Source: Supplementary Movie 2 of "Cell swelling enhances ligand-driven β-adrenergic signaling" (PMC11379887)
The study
The authors place cells in isotonic (300 mOsm) or hypotonic (200 mOsm) medium, stimulate the β2-adrenergic receptor (β2-AR) with the agonist isoproterenol (Iso), and examine steps of the signalling cascade with fluorescent reporters.

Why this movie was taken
It illustrates the assay for Gs protein activation. HEK293AD cells express SNAP-tagged β2-AR, heterotrimeric Gs and nanobody 37 fused to eYFP (Nb37-eYFP), which binds the active, nucleotide-free Gαs in the receptor-Gs complex. TIRF microscopy shows mainly fluorescence at or near the basal membrane. The legend lists Nb37-eYFP (channel 1) and SNAP-β2-AR (channel 2); the first and last frames show one orange image, probably Nb37-eYFP, but this is not labelled. Iso is added at 3 nM, then 10 µM; printed labels give the condition. Whether this cell is in isotonic or hypotonic medium is not stated. Methods give 4 s per frame for such recordings, but the interval in this 100-frame file is not confirmed. Scale bar 10 µm.

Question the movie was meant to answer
Does the Nb37-eYFP signal at the basal membrane change with each Iso addition, and if so how and where?

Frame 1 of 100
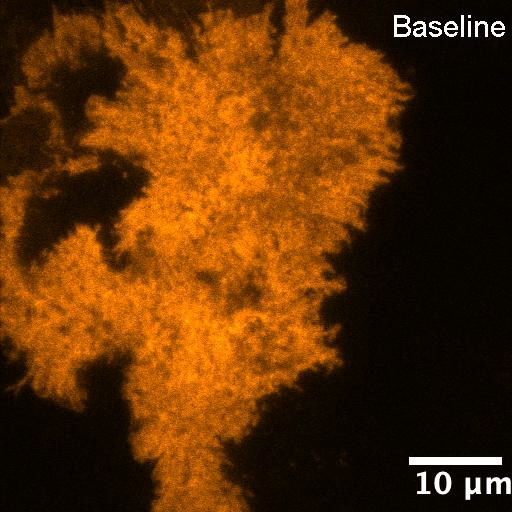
Β2-adrenergic receptors in the basal membrane of these HEK293AD cells await agonist. From other work, isoproterenol binding lets the receptor engage heterotrimeric Gs and open Gαs so that GDP leaves. Nb37-eYFP recognises that brief nucleotide-free state, before GTP loads and Gαs goes on to stimulate adenylyl cyclase. Because the nanobody is otherwise soluble in the cytosol, Gs activation should draw it to the membrane and raise its signal in the thin TIRF layer. The experiment asks how much is recruited, and where, first at 3 nM Iso, a low dose probably leaving many receptors unoccupied, then at a near-saturating 10 µM.

At baseline, the signal, presumably Nb37-eYFP, fills the adherent footprint diffusely, out to a fringed margin of small protrusions, with no sharp puncta or bright rim. That fits a mostly free nanobody pool in the cytosol just above the glass, although one frame cannot exclude some binding to constitutively active receptor-Gs complexes. The fine mottling and small dim patches probably mark organelles excluding cytosol or membrane lifted off the coverslip, rather than signalling domains. The large dark gaps on one side look like uncovered glass between lobes or neighbouring cells. Since membrane height also alters TIRF brightness, recruitment must be judged against this starting pattern.

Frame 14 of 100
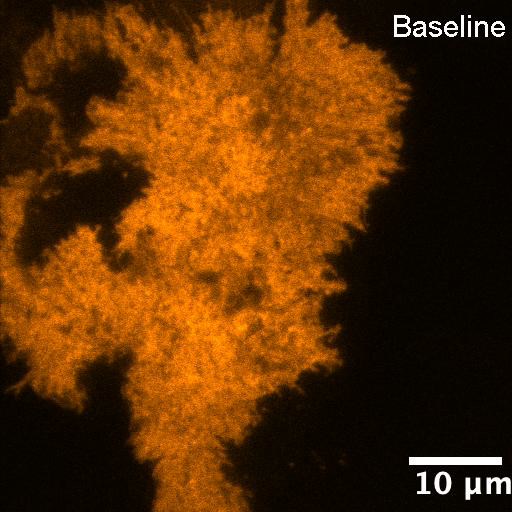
Without agonist, the cell holds a nearly steady baseline: receptor and Gs are producing no detectable build-up of membrane-bound nanobody. The signal, presumably Nb37-eYFP, shows no rise, no new puncta and no bright rim through frame 14, roughly 50 s if the 4 s interval applies; it instead slips by about 3% over the first ten or so frames and then levels off, as mild bleaching or slight settling would produce. Any constitutive Gs activation is therefore either constant or too small to see against the cytosolic pool. The footprint and its fringe of protrusions also keep their outline, so the cell is neither spreading nor retracting enough to mimic recruitment.

The larger dim patches in the middle of the footprint stay in place with only slight changes in shape. Most of the finer mottling also persists from frame to frame beneath camera noise, so it probably reflects slowly changing relief of the basal membrane, or organelles near it, rather than fast stirring of cytoplasm. This stability makes the coming 3 nM Iso step easier to judge.

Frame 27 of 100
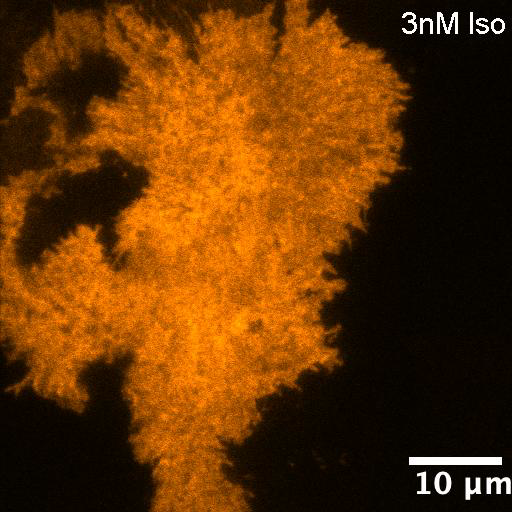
As 3 nM Iso is added, Nb37-eYFP begins to rise across the basal membrane, but much of the first change looks mechanical, so early Gs activation is not yet clear. The cell holds its baseline through frame 25. In frame 26, the first with Iso, the signal steps up, and by frame 27 the footprint as a whole is about 10% brighter, fringe included, while the main dim central patch gains far more, around 70%, and fills in, smoothing the mottling there.

Nb37-eYFP drawn to active receptor-Gs complexes should raise the signal wherever receptor-bearing membrane meets the glass, and the modest rise over lobes and fringe is compatible with that. The disproportionate filling within two frames better fits raised membrane pressed down, perhaps by the fluid addition, or organelles moving away; a slight focus shift could soften detail too, although the fringe stays sharp and blur alone would not raise the total signal. This favours raised membrane over fixed organelles as the cause of the patches. Recruitment and settling probably overlap here, and only a rise that outlasts the filling would separate them.

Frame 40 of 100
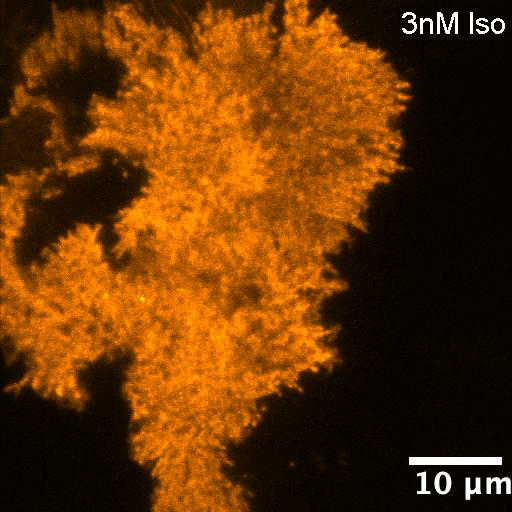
Under 3 nM Iso, Nb37-eYFP remains raised at the basal membrane, so low-dose Gs activation now looks likely, although part of the first jump was mechanical. The signal peaks about 13% above baseline near frame 29, slips a little as the dim central patches return, and still stands about 11% up at frame 40. The fringe and the narrow lower part of the footprint do not slip: they climb steadily to 20 to 25% above baseline, and many protrusions stand out more strongly.

The filling of the central patches was therefore transient, whereas the gain in adherent membrane and protrusions outlasts it. Sharper focus could heighten contrast but would not by itself raise the total, and the returning dim patches argue against a general press toward the glass. Nanobody leaving the cytosol for active receptor-Gs complexes fits best, though protrusions flattening onto the glass could add to the edge signal. From about frame 34 the texture also coarsens into brighter patches and dimmer gaps; nearly all the brighter granules sit where the baseline was already locally brighter.

One bright punctum appears at about frame 34 to 36 and stays in place through frame 40. It could be a receptor-Gs cluster or vesicle, but also an aggregate; a single spot is not evidence of general clustering.

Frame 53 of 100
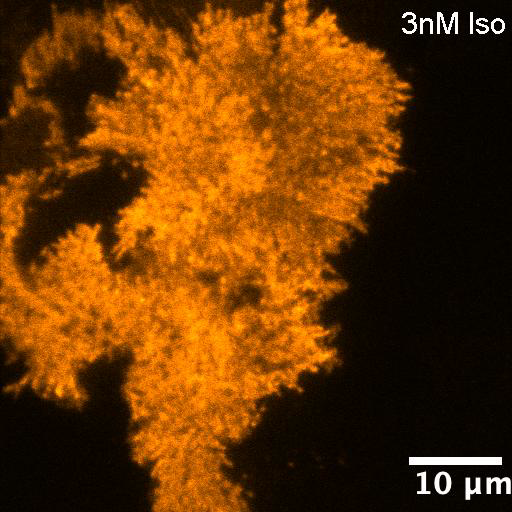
Under continued 3 nM Iso, the cell adds slowly to its membrane-associated Nb37-eYFP, which suggests that low-dose receptor-Gs coupling is still building. The footprint climbs from about 11 to 15% above baseline between frames 40 and 53, without a step, and the gain appears across the lobes and central band as well as in the fringe. The dim central patches meanwhile sink back to roughly their baseline level.

Brightening of adherent membrane while the patches fall is hard to explain by the whole cell settling on the glass or by stronger illumination. Slow growth is plausible if 3 nM Iso occupies few receptors and each nucleotide-free Gαs lasts only briefly before GTP loads. Loss of cytosolic nanobody to the membrane could deepen the dim areas, but so could membrane lifting there, and this movie does not separate them.

The isolated punctum stays bright through about frame 48, then fades in place and is faint by frames 51 to 53, while a second one shows a few micrometres away at frames 49 to 51. That makes lasting aggregates less likely; vesicles entering and leaving the TIRF layer or short-lived clusters would fit. Two transient spots are still not general clustering.

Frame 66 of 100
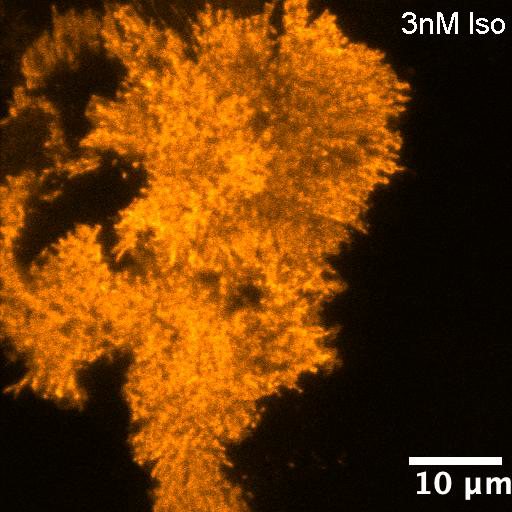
Low-dose agonist is probably sustaining a membrane-associated pool of Nb37-eYFP, which grows until about frame 62 to 64 and then levels off near 18% above baseline. The cell's adherent patches and many protrusion tips become brighter and more granular against dimmer gaps, gradually and without a step, while the footprint keeps its outline. A rise lasting well over two minutes at 4 s per frame, in which the dim gaps do not share, fits recruitment better than a brief disturbance or drifting focus.

Slow build-up followed by a level pool is plausible if 3 nM Iso occupies few receptors and nanobody capture comes to match release, though nanobody binding may itself prolong the nucleotide-free state. Without a vehicle control, a contribution from closer adhesion cannot be excluded.

Small bright granules are now several times more numerous inside the footprint than at baseline, but nearly all sit where the membrane was already locally brighter. That fits nanobody added to existing relief, such as folds and close contacts, rather than receptors gathering into new large clusters. The second small punctum persists, faintly and drifting slightly, to about frame 66.

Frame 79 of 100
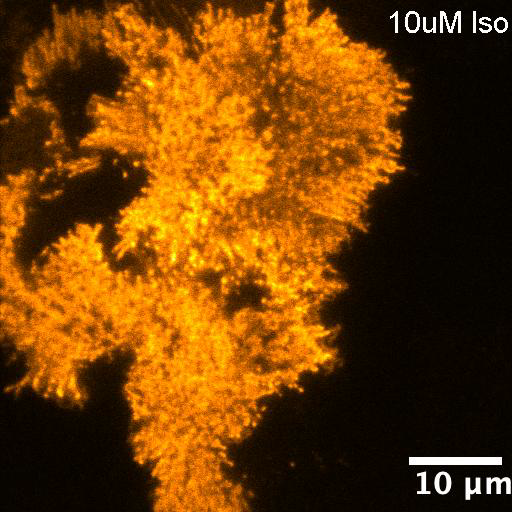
Saturating agonist is now probably driving a rapid burst of Gs activation: with 10 µM Iso occupying receptors that 3 nM left empty, many more Gαs become nucleotide-free and capture Nb37-eYFP from the cytosol. Under 3 nM, the cell holds its level pool through frame 74, when a brief jolt of about 0.2 µm probably marks the addition. The rise starts in frame 75, just before the printed label changes in frame 76, and by frame 79 the footprint is about a tenth brighter than before and still climbing. Adherent patches, short streaks and protrusion tips all brighten, while the central gaps darken, the largest by about a quarter.

The first addition filled these gaps, so this is not simply the same disturbance repeated. Darkening there could reflect nanobody leaving the cytosol, but membrane lifting at the gaps or sharper focus would look the same; the brightening of adherent membrane is the firmer evidence, because focus alone would not raise the total.

Recruitment is widespread. The gain looks largest in the central band beside the gaps, but that region was already among the brightest, and the proportional rise is similar over most of the footprint. Many of the brightest streaks and granules follow structures already visible under 3 nM, so nanobody is probably loading existing membrane folds or close contacts. Receptor clustering remains possible, but the unseen SNAP-β2-AR channel would be needed to test it.

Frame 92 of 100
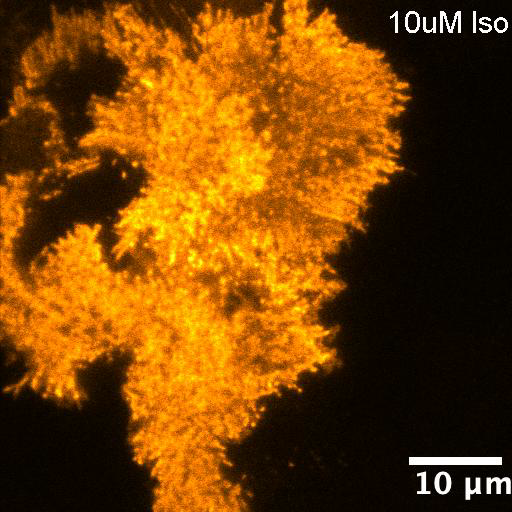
Under 10 µM Iso, the cell completes its recruitment and reaches a high, steady pool of Nb37-eYFP at the basal membrane, probably on active receptor-Gs complexes. The signal goes on rising after frame 79, which had reached only about 60% of the full step, and slows smoothly to a plateau near frame 88, roughly a fifth above the 3 nM level. Adherent lobes and the central band all share this later gain, while the fringe has nearly finished rising, and the brightest streaks keep their places. The approach has a time constant of about five frames, 20 s at 4 s per frame, which fits high receptor occupancy with available Gs, receptor or nanobody becoming limiting; mixing of the added drug may also set this pace. No decline reveals desensitisation over this interval, though bound nanobody could mask it by stabilising nucleotide-free Gαs.

Meanwhile the dim central gaps shrink and partly refill, and small holes in the lower lobes soften, which suggests raised membrane returning toward the glass. Their refilling while recruitment persists means their earlier darkening need not have been cytosolic depletion. Granules do not keep multiplying; they become slightly fewer and less distinct as the surrounding membrane brightens.

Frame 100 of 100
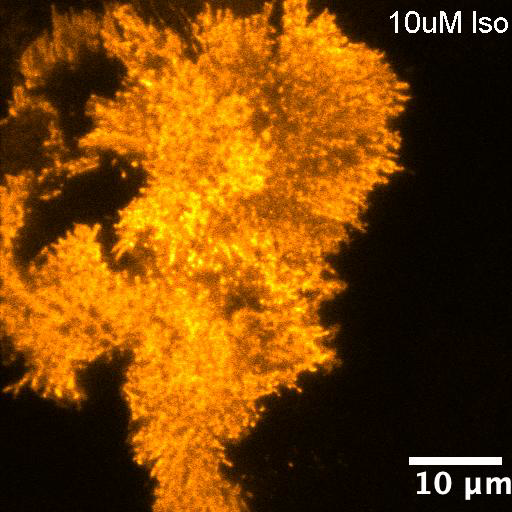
Under 10 µM Iso, receptor and Gs hold the raised Nb37-eYFP pool at the basal membrane to the end of the movie. The central band, adherent lobes and protrusion tips keep their brightness, with differences no larger than frame-to-frame flicker, and the dim gaps change little, so capture and release of nanobody are probably near balance. About 30 s, if 4 s per frame applies, is short for desensitisation, and bound nanobody could hide it.

Across the movie, the cell answers both doses. With 3 nM Iso the signal rises about 18% above baseline, partly slowly, after a first jump mixed with membrane movement or focus; with 10 µM it gains roughly another fifth, quickly, and holds it. The low dose thus gives a sizeable part of the final response, though bleaching, membrane contact and the display scale make the exact share uncertain. Recruitment is broad and roughly proportional to the signal already present, following existing membrane structure rather than forming new large clusters. Without the receptor channel, local receptor density cannot be separated from membrane contact, and one cell in unstated medium cannot show an effect of swelling.

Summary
Isoproterenol-bound β2-AR opens Gαs so that GDP leaves, and Nb37-eYFP binds this nucleotide-free state [PMC13031922], moving from cytosol to membrane. Times assume 4 s per frame, and the signal is presumed to be Nb37-eYFP. At baseline (0 to about 100 s), the cell shows a diffuse signal that slips about 3% and then stays level, consistent with mostly free nanobody. When 3 nM Iso appears (frame 26, about 100 s), the whole footprint brightens by about 13% within four frames while dim central patches fill, probably because membrane nears the glass or focus shifts. The patches return by about frame 46, but adherent membrane and protrusions stay raised and climb to about 18% above baseline by frame 64 (about 250 s), then level off. With 10 µM Iso (rise from frame 75, about 296 s), adherent patches, streaks and protrusion tips brighten together, gaining roughly another fifth by frame 88 (about 350 s). The raised pool then holds to frame 100 (about 395 s). The footprint largely keeps its outline, so spreading does not explain the rise.

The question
Yes: the basal signal rises after each Iso addition. After 3 nM Iso it steps up within a few frames, then grows slowly to a level near 18% above baseline. Membrane movement or focus explains part of the first jump, but not a rise that outlasts the filling of the dim patches and that those patches do not share; recruitment is likely, though unproven without a vehicle control. After 10 µM Iso the signal rises faster, with a time constant of about 20 s, and plateaus roughly a fifth above the 3 nM level. Both rises are broad. The largest absolute gain at 10 µM is in the already bright central band, but the proportional gain is similar over most of the footprint; at 3 nM the fringe gains most in proportion. Granules become more distinct on existing structure, without new large clusters. This supports Gs activation at both doses and more at the higher one. The display scale, which compresses the brightest areas, makes exact sizes approximate, and the movie lacks a visible receptor channel and a stated osmolarity.

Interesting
First, the strongest 10 µM signal follows membrane structures already visible at 3 nM, and faintly at baseline (frames 24, 53, 79 and 100). Receptor or Gs may be enriched in folds or protrusions, or these sites may simply hold more membrane near the glass; the nearly even proportional rise favours the second. Confidence in the pattern is high, in enrichment low. Dividing Nb37 signal by an inert membrane marker, alongside SNAP-β2-AR, would test it.

Second, the two additions move the central dim patches in opposite directions: they fill at frames 26 to 29 and return, then the largest darkens by about a quarter at frames 75 to 78 and refills by frame 92. The basal membrane may rise and fall at preferred sites; confidence is moderate, since focus may contribute. Interference reflection imaging with vehicle additions would separate these causes.

Third, the signal shows no decline during roughly 100 s of 10 µM Iso. Desensitisation may be slower, or Nb37 may trap Gαs and mask it; confidence in either is low. Longer recordings, lower Nb37 expression and antagonist addition would help.

